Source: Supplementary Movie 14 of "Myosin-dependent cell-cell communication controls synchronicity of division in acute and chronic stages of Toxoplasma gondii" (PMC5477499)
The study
The authors remove individual myosins, or a chaperone that myosins need, from Toxoplasma and examine movement, division and whether parasites sharing a vacuole or cyst exchange soluble material. For the last point they use FRAP: GFP in a chosen area is bleached with a laser and fluorescence is then followed.

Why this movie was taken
It applies FRAP to bradyzoites (the slow-growing, cyst-forming stage) in tissue cysts collected from mouse brain 4 weeks after infection. The parasites are type II strain ME49, wild type, stably expressing soluble GFP (green). Two fields are side by side, both labelled "In vivo cyst"; the right one is shown at larger magnification, and whether it is the same cyst is not stated. The opening frame carries numbered outlines: red (1) is the bleached area, the others are areas where fluorescence was measured. The outlines are not cell structures. Methods: three images before two full-power 488 nm bleaches, then one image every 5 or 10 s. The printed clock, apparently min:s, ends at 03:10. No scale bar.

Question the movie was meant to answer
How does GFP fluorescence in the bleached area and in other areas of the cyst behave in the minutes after bleaching?

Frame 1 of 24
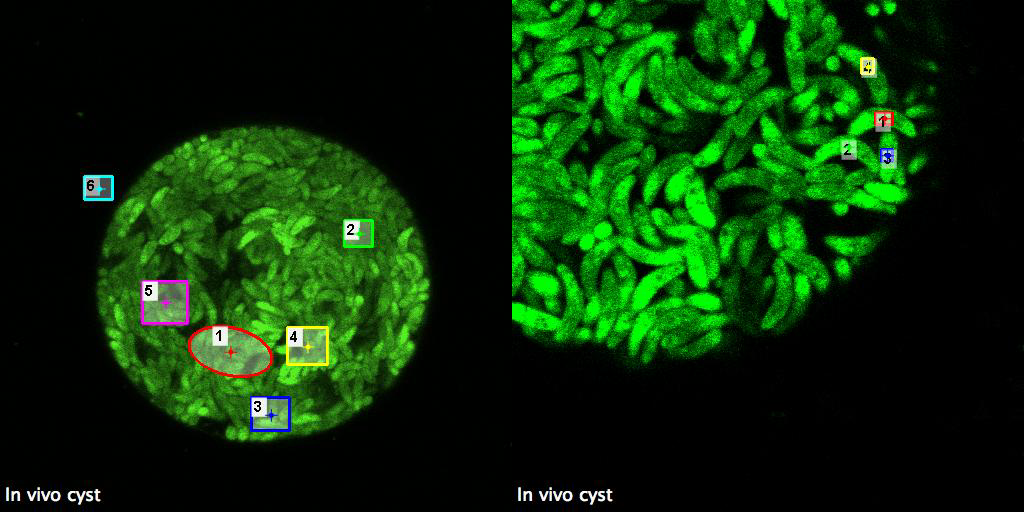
This is a tissue cyst, the chronic form of Toxoplasma in mouse brain: slow-growing bradyzoites packed in a matrix behind a glycan-rich wall made from the modified vacuole membrane. Neither matrix nor wall is labelled, but the wall's confinement probably explains the smooth, round boundary of the whole cyst. Soluble GFP fills each parasite's cytosol, so bradyzoites appear as separate crescents, or as round profiles where the optical section cuts across them, with GFP-poor gaps between.

In fast-growing tachyzoites, daughters can stay joined at their basal ends through a residual body, letting soluble proteins pass between them. The experiment asks whether bradyzoites in a mature cyst share cytosol in this way. The laser will bleach a group of parasites in the whole cyst and a small part of what looks like one parasite near the edge in the magnified field. GFP crosses a single cytosol within seconds, so bleaching one part should dim that whole cell. Connected partners would then refill it while losing signal themselves; an isolated cell would stay dim.

The parasites have not yet been bleached: both target areas still fluoresce. Neighbouring bradyzoites differ in brightness, which hints at incomplete mixing, although focal depth or expression differences could also produce this.

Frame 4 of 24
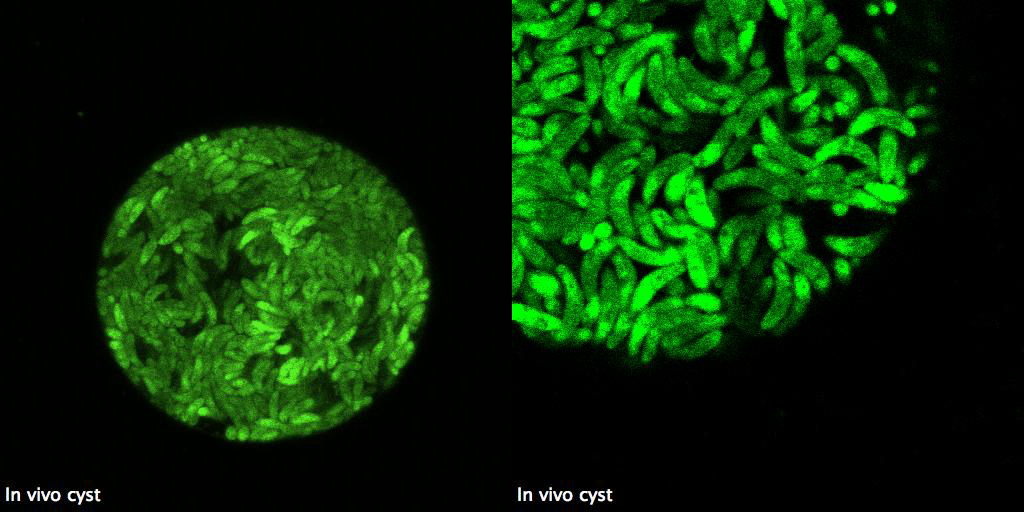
The cyst is still in its unbleached state, and nothing in it has moved or changed its GFP content. This says little about how still the bradyzoites are, because the two images without outlines are the same two exposures already shown with them, so the resting cyst is seen at only two moments. Close packing and the surrounding matrix probably hold these slow-growing cells in place, but the later frames will have to test that.

With the outlines gone, the target in the whole cyst proves to be a cluster of closely packed, GFP-filled bradyzoites. In the magnified field it lies on the middle of a single arched parasite at the cyst edge. The measured neighbours appear as separate crescents, and an unmeasured, strongly curved parasite ends close beside the target's inner tip. Bright and dim cells lie side by side. That fits separate cytosols but does not establish them, since a thin connection outside this optical section would be missed and differences in depth would look similar.

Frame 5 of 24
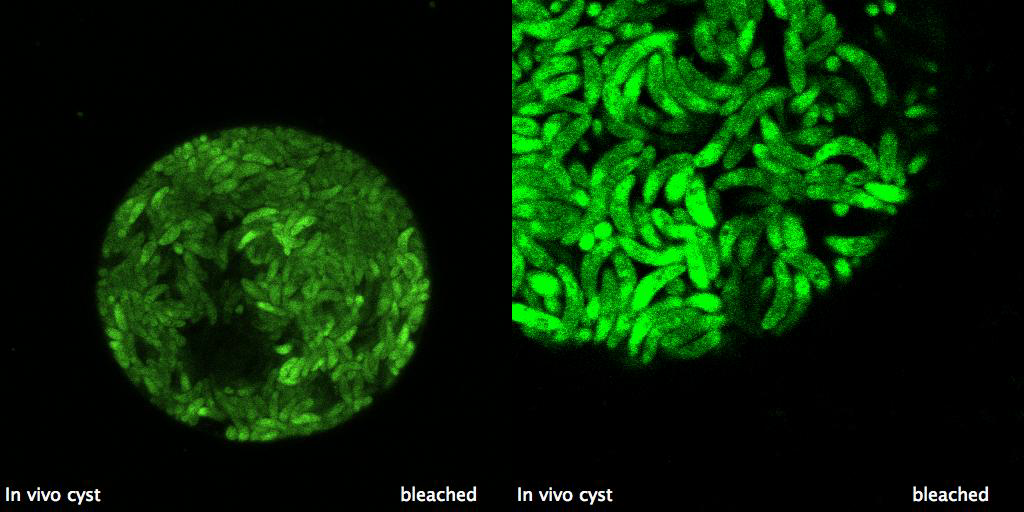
The laser has destroyed GFP fluorescence in the targeted bradyzoites, and nearby parasites have lost part of theirs. In the magnified field, the arched parasite at the cyst edge falls to about a tenth of its signal along its whole length, although the target covered only its middle. Soluble GFP therefore probably moved freely through its cytosol, bringing molecules from both ends into the beam, though stray light may have helped. The strongly curved parasite beside its inner tip drops to roughly half, and the upright crescent just below it to about two thirds, while the other two neighbouring crescents lose much less.

These partial losses could come from bleaching light reaching cells that lie close to, above or below the target, or from GFP draining through a connection while the laser was on. Bleaching light is the simpler cause for most of it, because in the whole cyst the dimming fades outward through the bordering cells all around the nearly black cluster. No neighbour has shifted into the gap, so the dark cells are probably still there. A connection that remains open should now let the half-bleached parasite lose more GFP while the dark one gains it.

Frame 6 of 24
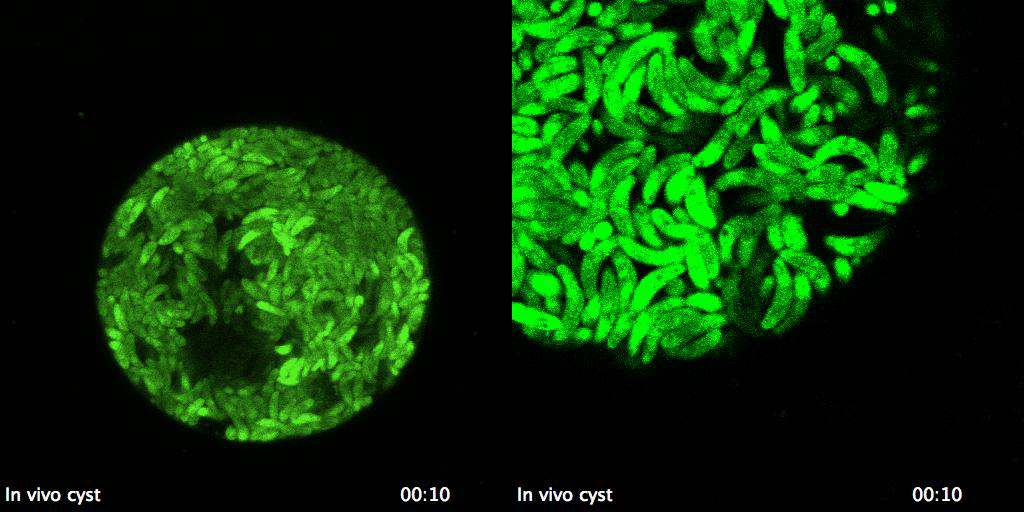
The targeted bradyzoites have not regained GFP by 00:10 beyond a trace. The cluster in the whole cyst is still nearly black inside its rim of partly dimmed cells, and the arched parasite at the edge of the magnified cyst stays at about a tenth of its signal along its length. GFP crosses a single cytosol within seconds, so an open, wide connection to an unbleached partner should already have begun refilling these cells.

The partly bleached neighbours behave differently. Relative to distant parasites, the curved one regains some signal, from somewhat under half to a little over half in its middle, and the upright crescent becomes even from end to end. Unbleached GFP within each cell is probably remixing, and some GFP may also be returning from a reversible dark state. Neither cell loses GFP as a donor to the dark parasite would. The general brightening of both fields reaches cells far from the targets, so it is more likely a change in imaging than new GFP. The parasites hold their positions, so none has glided in to replace the bleached cells.

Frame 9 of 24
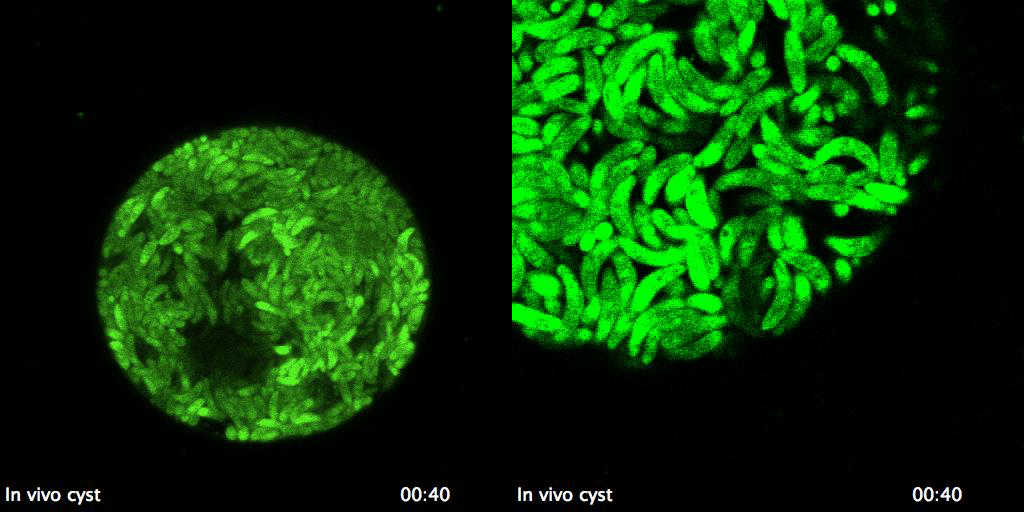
The targeted bradyzoites still have not regained GFP by 00:40. In the whole cyst the cluster stays nearly black, with no brightening creeping in from its partly dimmed rim. In the magnified field the arched parasite stays at about a tenth of its signal, while the curved parasite beside it holds roughly half and the upright crescent about two thirds. Neither neighbour is draining and the dark cell is not filling, so no GFP visibly passes down this steep difference. The faint haze within the dark cluster is not growing, so it is probably light from parasites above or below the section.

The longer wait makes the absence more telling. As a rough estimate, a bridge a few tenths of a micrometre wide should pass a noticeable share of a cell's GFP in about this time, so only a much narrower or blocked connection would now fit. The cluster alone is weaker evidence, because parasites joined only to each other would all have been bleached together. New GFP synthesis is too slow to matter here, and the parasites keep their positions.

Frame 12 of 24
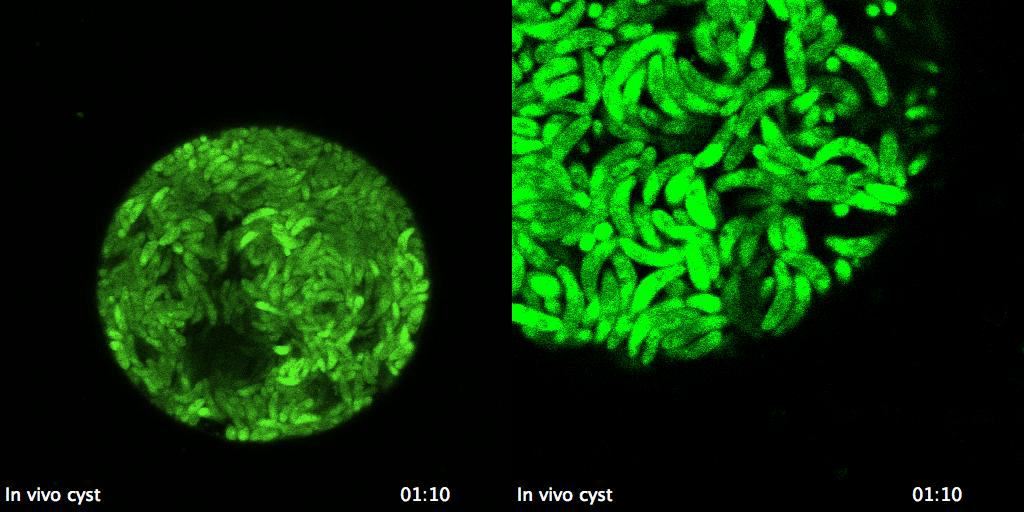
The bleached bradyzoites remain without recovered GFP at 01:10, so the system has not visibly changed. The arched parasite at the edge of the magnified cyst is still much darker than the crescents near it, and none of these is fading selectively. In the whole cyst, the dark cluster keeps its graded rim, with no front spreading inward. The faint curved profile around a dark gap beside the bleached parasite is the neighbour that lost about half its GFP at bleaching. It has neither recovered further nor lost more, so it still holds about five times the dark cell's remaining share without the two evening out.

Diffusion needs no energy, so even parasites made sluggish by removal from the brain should refill through an open bridge. The continued absence therefore points to bradyzoites holding separate cytosols, although laser damage could have sealed a connection in the targeted cells. The unbleached parasites also keep their GFP, with dark spaces between them, so their membranes appear intact and the matrix is not acting as a shared GFP pool.

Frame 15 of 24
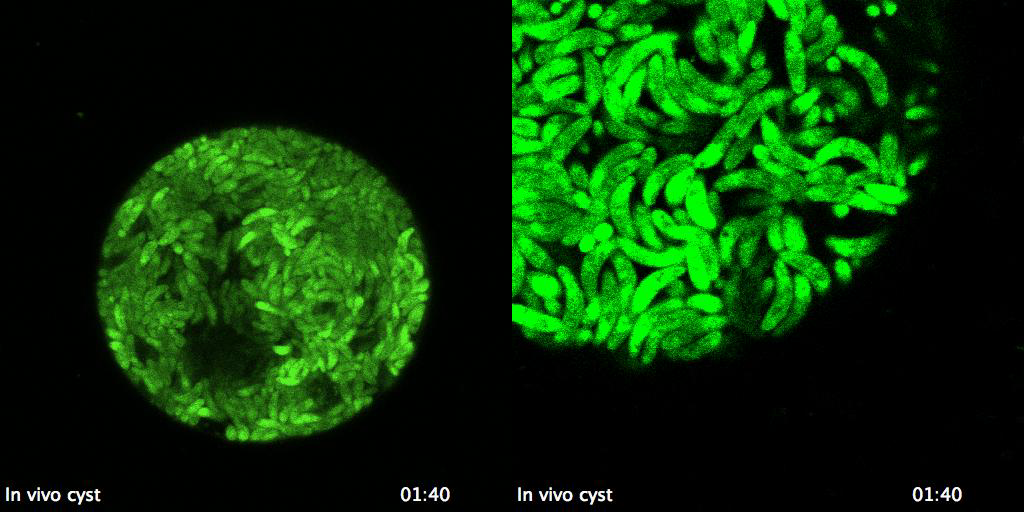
The bleached bradyzoites still have no recovered GFP at 01:40, so the system has not visibly changed. The targeted cluster in the whole cyst remains dark inside its partly dimmed rim, and the arched parasite in the magnified field stays dim while the crescents against it keep their signal. Another half minute without refilling or donor loss further limits any slow exchange through a narrow bridge.

The half-bleached curved parasite stays at roughly half to six tenths of its original signal. Its small ups and downs match those of unbleached parasites far from the target, and the whole magnified field is slowly drifting, so they need no GFP transfer to explain them. Small dark flecks inside several fluorescent bradyzoites are probably GFP-excluding bodies, perhaps the amylopectin granules that are characteristic of bradyzoites (PMC5574715). The parasites otherwise hold their places, with no gliding that could mix bleached and unbleached cells.

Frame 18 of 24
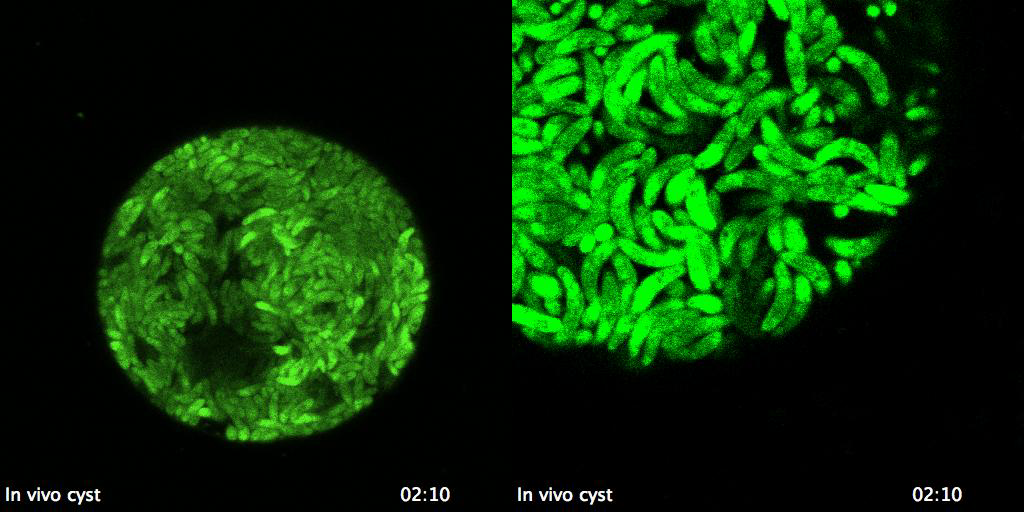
The bleached bradyzoites still have not regained GFP at 02:10, so the system has not visibly changed. The targeted cluster remains dark in the whole cyst. In the magnified field the arched parasite stays dim against crescents that hold their signal, and the half-bleached curved parasite beside it has neither gained nor lost GFP beyond the small frame-to-frame variation.

The two now keep very different GFP levels side by side after two minutes, and unbleached neighbours elsewhere keep their unequal brightness too. Freely mixing cytosols would tend to even these out. Separate cytosols could also matter for growth: in other work, connected tachyzoites divide in step and lose synchrony when the connection fails (PMC6372287), while cultured bradyzoites lose replicative synchrony, though coordinated bursts have been reported in older mouse cysts (PMC12306163). Without a shared cytosol, each bradyzoite could probably set its own cell-cycle timing, but no division is visible here and this movie does not test that link.

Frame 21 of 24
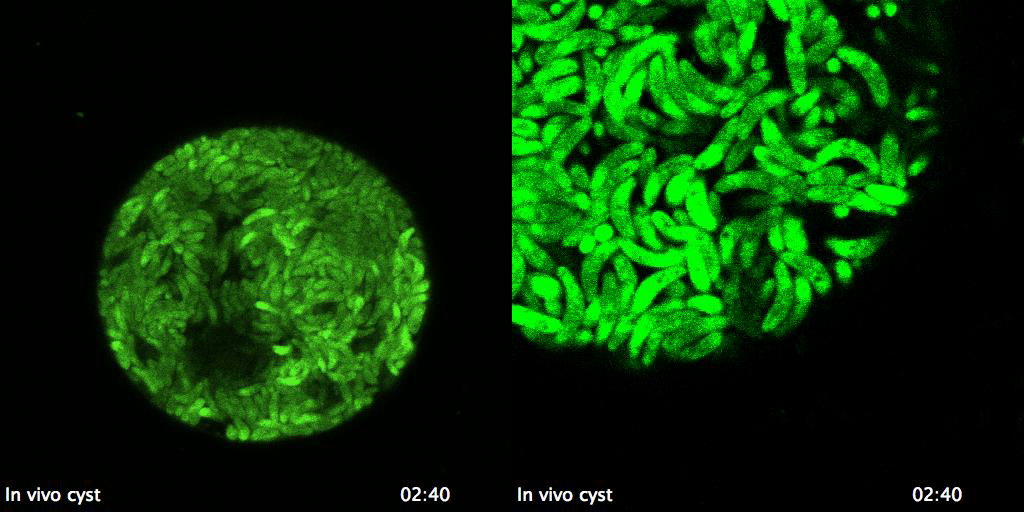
The bleached bradyzoites remain without recovered GFP at 02:40, so the system has not visibly changed. The targeted cluster in the whole cyst is still dark up to its border, and the single bleached parasite in the magnified field remains dim beside crescents that keep their GFP. The whole cyst looks marginally dimmer, but without selective loss next to the target, so this is more likely imaging variation or mild bleaching during imaging than GFP leaving donor cells.

The result has a size limit. GFP is a protein of about 27 kDa, so its failure to cross argues against exchange of soluble proteins this large, but ions or small metabolites could still pass by routes this experiment cannot detect. Dark flecks persist in the same places within several fluorescent parasites, including one near the bleached cell, which supports real GFP-excluding bodies rather than noise, though their identity remains a guess.

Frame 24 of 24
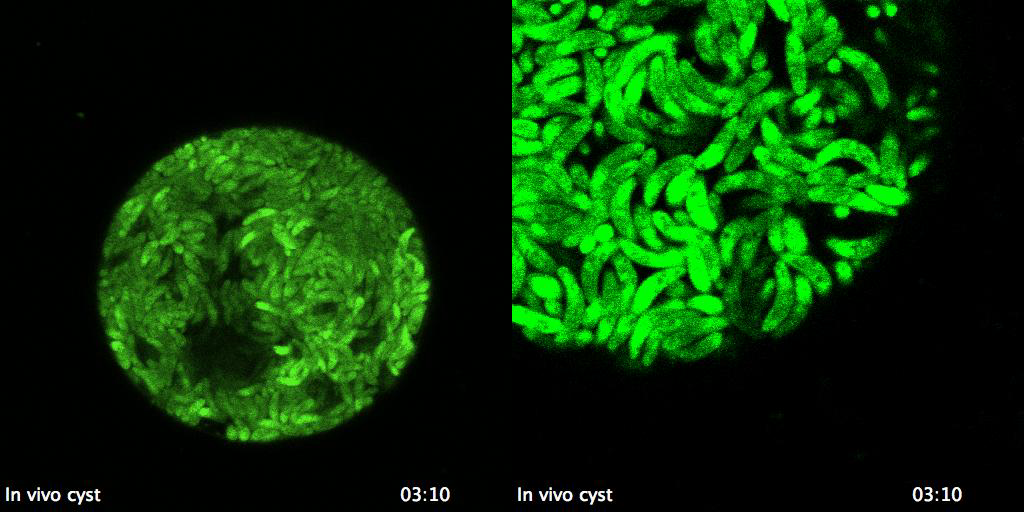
The bleached bradyzoites finish the recording at 03:10 without GFP recovery beyond a trace, so the system has not changed. In the whole cyst, the targeted cluster is still dark inside its partly dimmed rim. In the magnified field the arched parasite remains at about a tenth of its original signal. The curved parasite beside it still holds roughly half to six tenths and the upright crescent slightly under two thirds, with no further loss that stands out from the variation among distant cells.

Over about three minutes, then, neither target behaved as if it shared cytosol with its surroundings. In this study's tachyzoite movie, a bleached parasite in a four-cell vacuole rose from about a tenth to over half of its signal in roughly a minute while its siblings dimmed. The simplest reading is that these mature-cyst bradyzoites keep separate pools of soluble protein. The conclusion is limited: the magnified field tests one bleached parasite and its near neighbours, and the cluster cannot reveal links among cells bleached together. A link that drained the neighbours during bleaching and then closed is unlikely but not excluded. Recently divided pairs elsewhere could still be connected, and why connections would be absent or closed is not shown here.

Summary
A Toxoplasma tissue cyst packs slow-growing bradyzoites into a matrix behind a wall. Each parasite fills its cytosol with soluble GFP, so an open connection between parasites should let GFP flow from one to another. Before bleaching (frames 1–4, which show two exposures, each with and without outlines), bright and dim bradyzoites lay side by side. The laser then removed GFP fluorescence from the targets (frame 5, "bleached"). In the whole cyst a cluster went dark with a graded rim of partly dimmed cells. In the magnified field a single arched parasite fell to about a tenth of its signal along its whole length although only its middle was targeted, so GFP probably mixes freely within one cell. Two neighbours also lost part of their GFP at that moment: a curved parasite dropped to roughly half and an upright crescent to about two thirds, most likely through bleaching light reaching them.

From 00:10 to 03:10 neither target regained GFP beyond a trace. The partly bleached neighbours recovered slightly at first, then stayed level beside the dark cell, and fluorescence did not spread inward from the cluster's rim. The bradyzoites kept their places. The simplest reading is that each parasite holds its own pool of soluble protein, whereas tachyzoites can share cytosol through a residual body (PMC6372287).

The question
GFP fluorescence in the bleached area drops at once and shows essentially no recovery up to 03:10. Distant areas keep their signal apart from general brightness and focus changes, while areas next to the target take a partial, one-time loss at bleaching and then hold steady. Frame 5 shows the losses; frames 6, 12, 18 and 24 show the absence of recovery.

The contrast with this study's other movies strengthens the answer: a bleached tachyzoite regained over half its signal in about a minute, bradyzoites cultured for 2–6 days regained roughly a third or somewhat more, and those cultured for 14 days regained almost nothing. The movie answers only partly whether bradyzoites are connected. The magnified field tests one bleached parasite and its near neighbours, links among cells bleached together are invisible, and recently divided pairs could still share cytosol. A link that closed during bleaching, very slow exchange, or passage of molecules smaller than GFP also remains possible.

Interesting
The curved parasite beside the target loses much more GFP than two other crescents about as close (frame 5). It may lie partly above or below the target, in the bleaching light, or it may have been joined to the target and then cut off. I favour the first, because the two cells never evened out afterwards. Imaging the whole depth of the cyst before and after bleaching a single cell would decide.

Neighbouring bradyzoites differ in GFP brightness throughout (frames 1–24). Beyond fitting separate cytosols, this could mean they differ in expression or physiological state. I am moderately sure the differences are partly real, since depth also contributes. Three-dimensional stacks with a second, constitutive reporter and a cell-cycle marker would test it.

Small dark flecks stay in place inside several fluorescent bradyzoites (clear in frames 18 and 24). They are probably GFP-excluding bodies, perhaps amylopectin granules or other organelles; I am fairly sure of the exclusion, but the identity is a guess. Polysaccharide staining or correlative electron microscopy could settle it.

Some bradyzoites lie in nested, parallel arcs, and a few fan toward a common point, but no complete rosette is evident (magnified field). These groups could be sisters that stayed together after division, or merely curved cells packing tightly. My confidence in kinship is low. Multicolour lineage labelling, plus bleaching one member of many such pairs, would test both kinship and remaining connections.

